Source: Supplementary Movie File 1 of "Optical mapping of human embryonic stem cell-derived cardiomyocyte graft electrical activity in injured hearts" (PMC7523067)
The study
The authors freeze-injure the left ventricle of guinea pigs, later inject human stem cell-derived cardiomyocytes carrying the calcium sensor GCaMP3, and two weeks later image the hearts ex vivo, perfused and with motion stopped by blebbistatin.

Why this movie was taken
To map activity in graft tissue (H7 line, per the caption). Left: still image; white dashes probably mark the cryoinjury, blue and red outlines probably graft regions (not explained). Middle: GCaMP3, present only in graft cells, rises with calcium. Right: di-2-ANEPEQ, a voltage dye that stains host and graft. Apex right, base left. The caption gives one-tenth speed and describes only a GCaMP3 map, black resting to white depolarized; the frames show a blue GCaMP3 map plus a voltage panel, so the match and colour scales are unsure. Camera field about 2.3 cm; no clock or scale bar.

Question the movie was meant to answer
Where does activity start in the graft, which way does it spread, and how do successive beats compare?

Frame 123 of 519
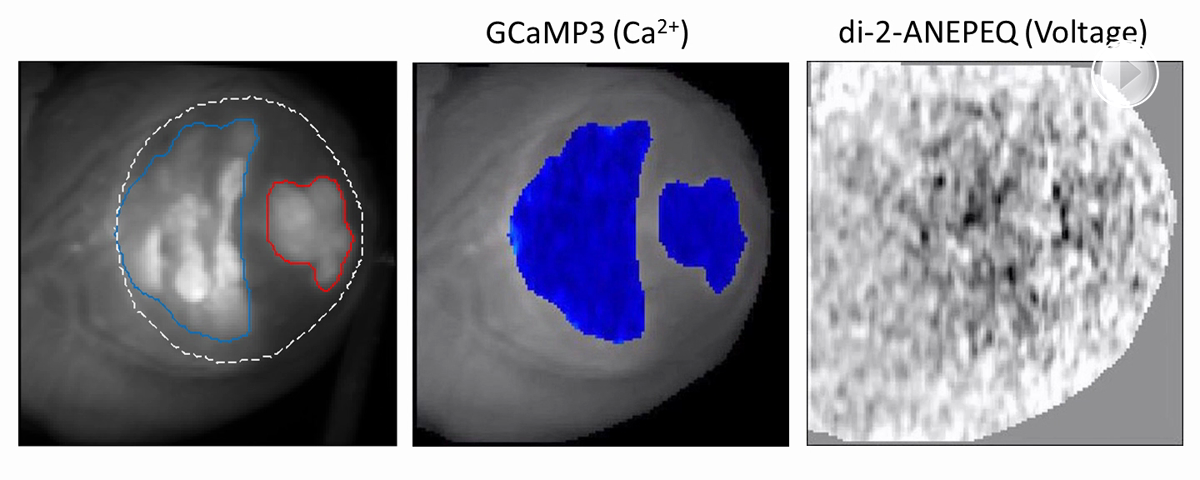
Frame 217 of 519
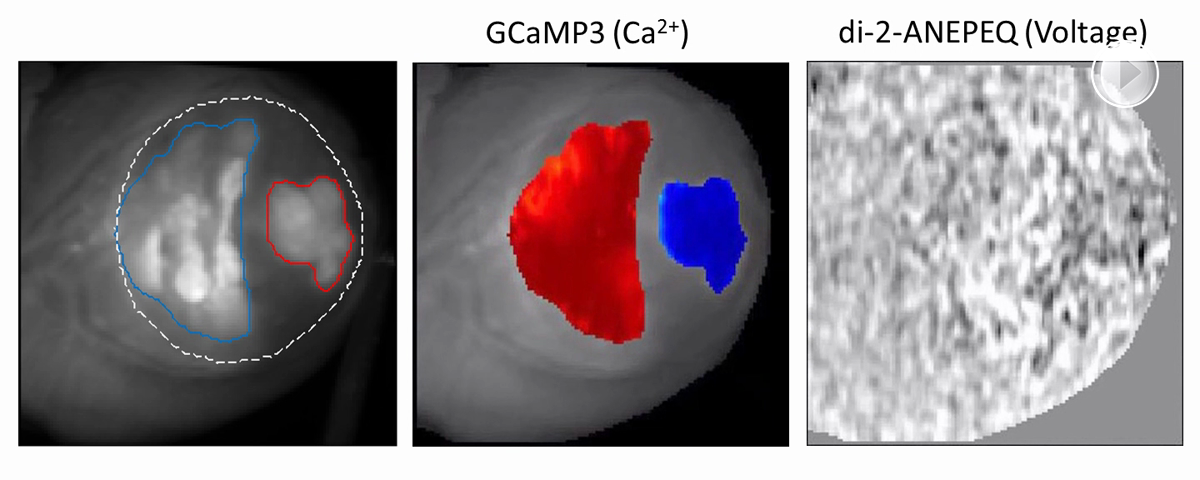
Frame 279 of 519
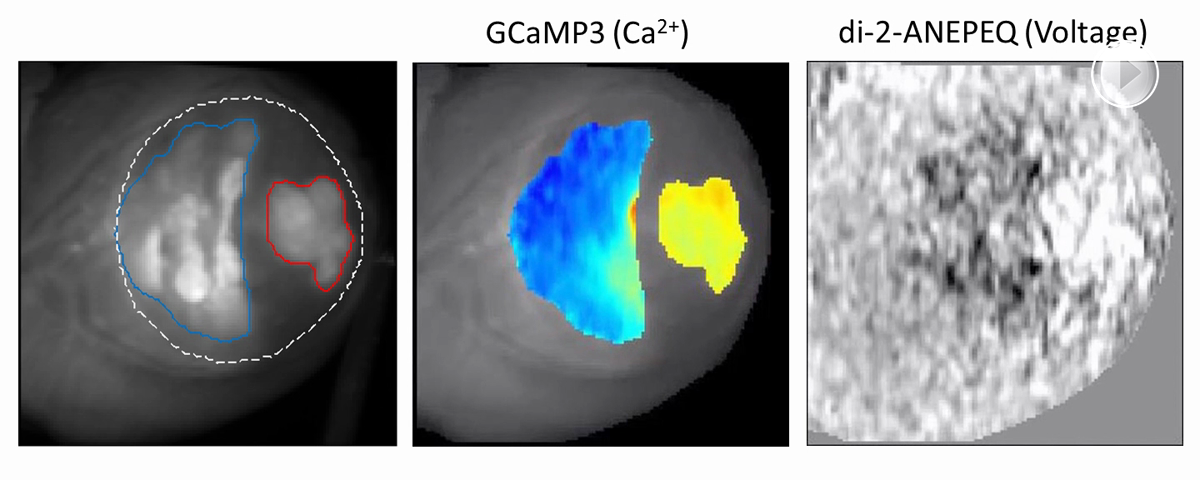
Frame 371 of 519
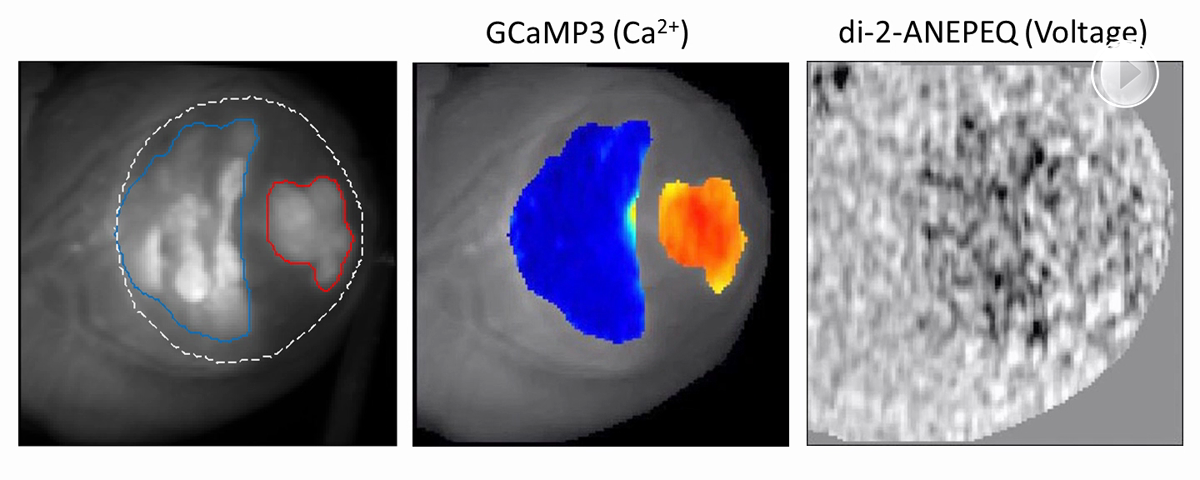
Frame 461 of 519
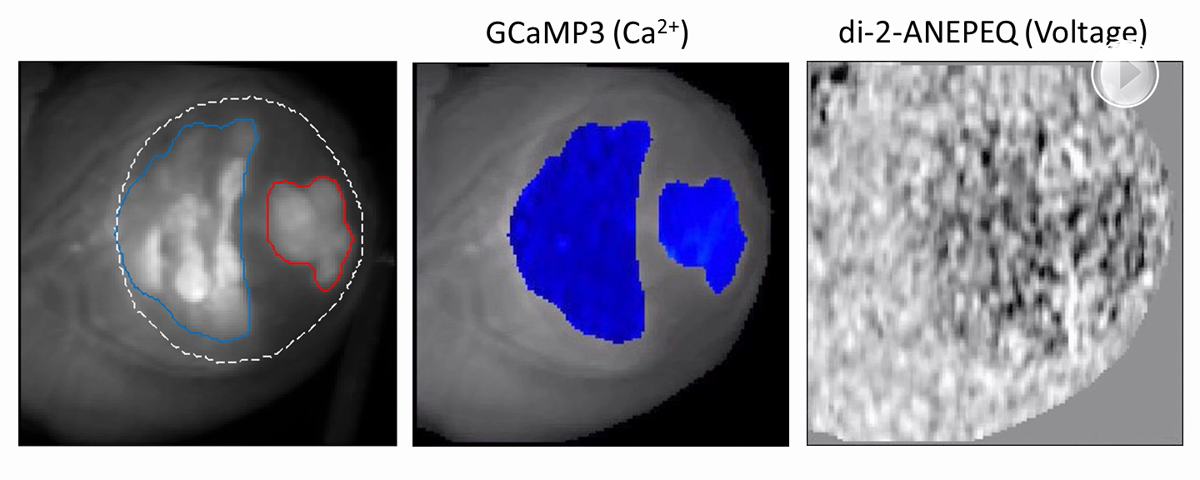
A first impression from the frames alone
Calcium keeps climbing through the plateau and peaks near the start of repolarization. Seen: GCaMP3 peaks near frame 211 in the large graft, where repolarization begins, and near 342 in the small graft, just before its voltage falls at about 348-358. The longer action potential has the longer calcium climb, and the small graft's rise looks like a nearly steady ramp while the large graft makes a larger early step. Established: in mature ventricle the transient normally peaks early in the plateau. Inference: the same sensor gives different times to peak in two grafts, so fixed GCaMP3 kinetics alone do not explain it. Sustained entry through L-type channels or reverse sodium-calcium exchange while depolarized may dominate over brief reticulum release.

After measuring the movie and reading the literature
Graft calcium climbs until its long beat ends
In two patches of transplanted human heart muscle in one heart, one beat each, the calcium signal kept rising for most of an unusually long electrical beat and peaked as the beat began to switch off; why is untested.

The causal tests are missing: nobody shortened the action potential, used a fast dye or blocked a calcium pathway here. What follows rests on 2 of 2 grafts in one heart, one beat each.

Both patches fire one long beat while the host is paced underneath. I recovered calcium from the colour map and removed the host rhythm from the voltage panel. The first reader's timing is right. In the large graft voltage is up from frame 143 to 221 and calcium peaks at 211; in the small graft voltage is up from 232 to 357 and calcium peaks at 342. Within the large graft, sites that repolarize later also peak later, even allowing for when each was activated. In the small graft, with ten tiles, the link is weaker and the calcium decay does not follow significantly.

A brief early release seen through one slow sensor cannot explain both grafts; it puts the small-graft peak 43 frames early. A drive lasting as long as the depolarization fits better, though it peaks 9 and 14 frames late and rises too fast in the small graft. The same sensor in another RUES2 graft peaks in about 0.15 s, so sensor speed alone is unlikely to set climbs of 0.6 and 0.9 s. I infer, at about 65%, that plateau length largely sets the calcium peak in these grafts. Whether free calcium itself climbs or is only held high while the sensor catches up is about even. The proposed mechanism, membrane entry over store release, is untested, and stem-cell myocytes are reported to need store release. Direction is open: GCaMP3 itself lengthens the action potential in RUES2 cells and GCaMP disturbs L-type channels in neurons.

The paper plots what appears to be this event as G1 and G2 in Figure 2, without comment that I found on calcium peak against repolarization. Figure 2 names RUES2, the movie caption H7; long action potentials favour RUES2. The relation does not generalise: both plotted ESI-17 preparations peak mid-plateau, and H7 and RUES2 aggregates peak at similar times.

The nearest known result is a positive correlation between action potential duration and calcium time to peak in single stem-cell myocytes. What is left is a new setting. Its practical use is a caution: in these two grafts, GCaMP3 peak time follows repolarization more than activation.

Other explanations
1. Flat sustained calcium seen through slow GCaMP3, no true climb: about 40%, compatible with plateau length setting the peak. For: the shared-time-constant box fits with tau about 44 frames. Against: over-predicts the small graft's early rise; tau exceeds the fitted decay of 34-40 frames.
2. Slow sensor alone with an early calcium peak: about 10-15%. For: authors call GCaMP3 particularly slow. Against: shared-pulse fit fails; faster transients in Fig. 1d.
3. Reverse causation, or GCaMP3 altering the cells: substantial and unresolved, since timing gives no direction. The paper reports that GCaMP3 lengthens APs in RUES2 cells; GCaMP alters L-type channels in neurons.
4. Intrinsic difference between the two grafts (perfusion, depth, maturity) that changes both AP length and calcium handling: cannot be excluded with two grafts; the within-graft gradient argues against it being the whole story.
5. Temporal filtering (Methods): about 5% as the cause of the 71 against 109 frame difference; it does blur onsets.
6. Sensor saturation: about 5-10%; no flat top, larger transients before dye.
7. GCaMP3 bleed into the inverted red channel mimicking repolarization: under 5%; none before dye according to the paper.

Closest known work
Nearest: PMC6078349 (opened). Patch clamp with calcium imaging in hiPSC-CMs; APD50 correlates positively with calcium time to peak (37 cells), and with EADs calcium followed the shape of voltage. Same relation. Differs: single cells in vitro, shorter APs. What is left as new: the relation in two uncoupled grafts in an injured heart with 0.7-1 s plateaus, and its gradient inside one graft.
PMC2671137 (opened): hESC-CM time to peak 150 +/- 25 ms; L-type entry needed but not sufficient, graded store release. Speaks against the entry-only mechanism; untransplanted cells, no GCaMP.
PMC5904127 (opened): GCaMP perturbs CaV1 gating in neurons (inactivation enhanced).
PMC3069979 and PMC5138832 (not opened; search abstracts): L-type dependence of hiPSC-CM transients; slow GCaMPs distort time courses.
PMC7523067 (source, opened): plots these traces without this analysis.

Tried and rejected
- Fixed early pulse with shared sensor filter, and pulse with per-graft decay: poor fits.
- Deconvolution to decide flat against climbing calcium: depends on an unmeasured sensor time constant.
- Movie 2 as repeat or control: no calcium channel.
- APD against time to peak by tile (rho 0.93): shares the onset term and is inflated; replaced by repolarization against peak time with onset partialled out.
- My earlier statement that post-washout beats behave alike: withdrawn, their peaks were not aligned to voltage.
- Bleed-through, colour clipping and repeated frames as causes: rejected.

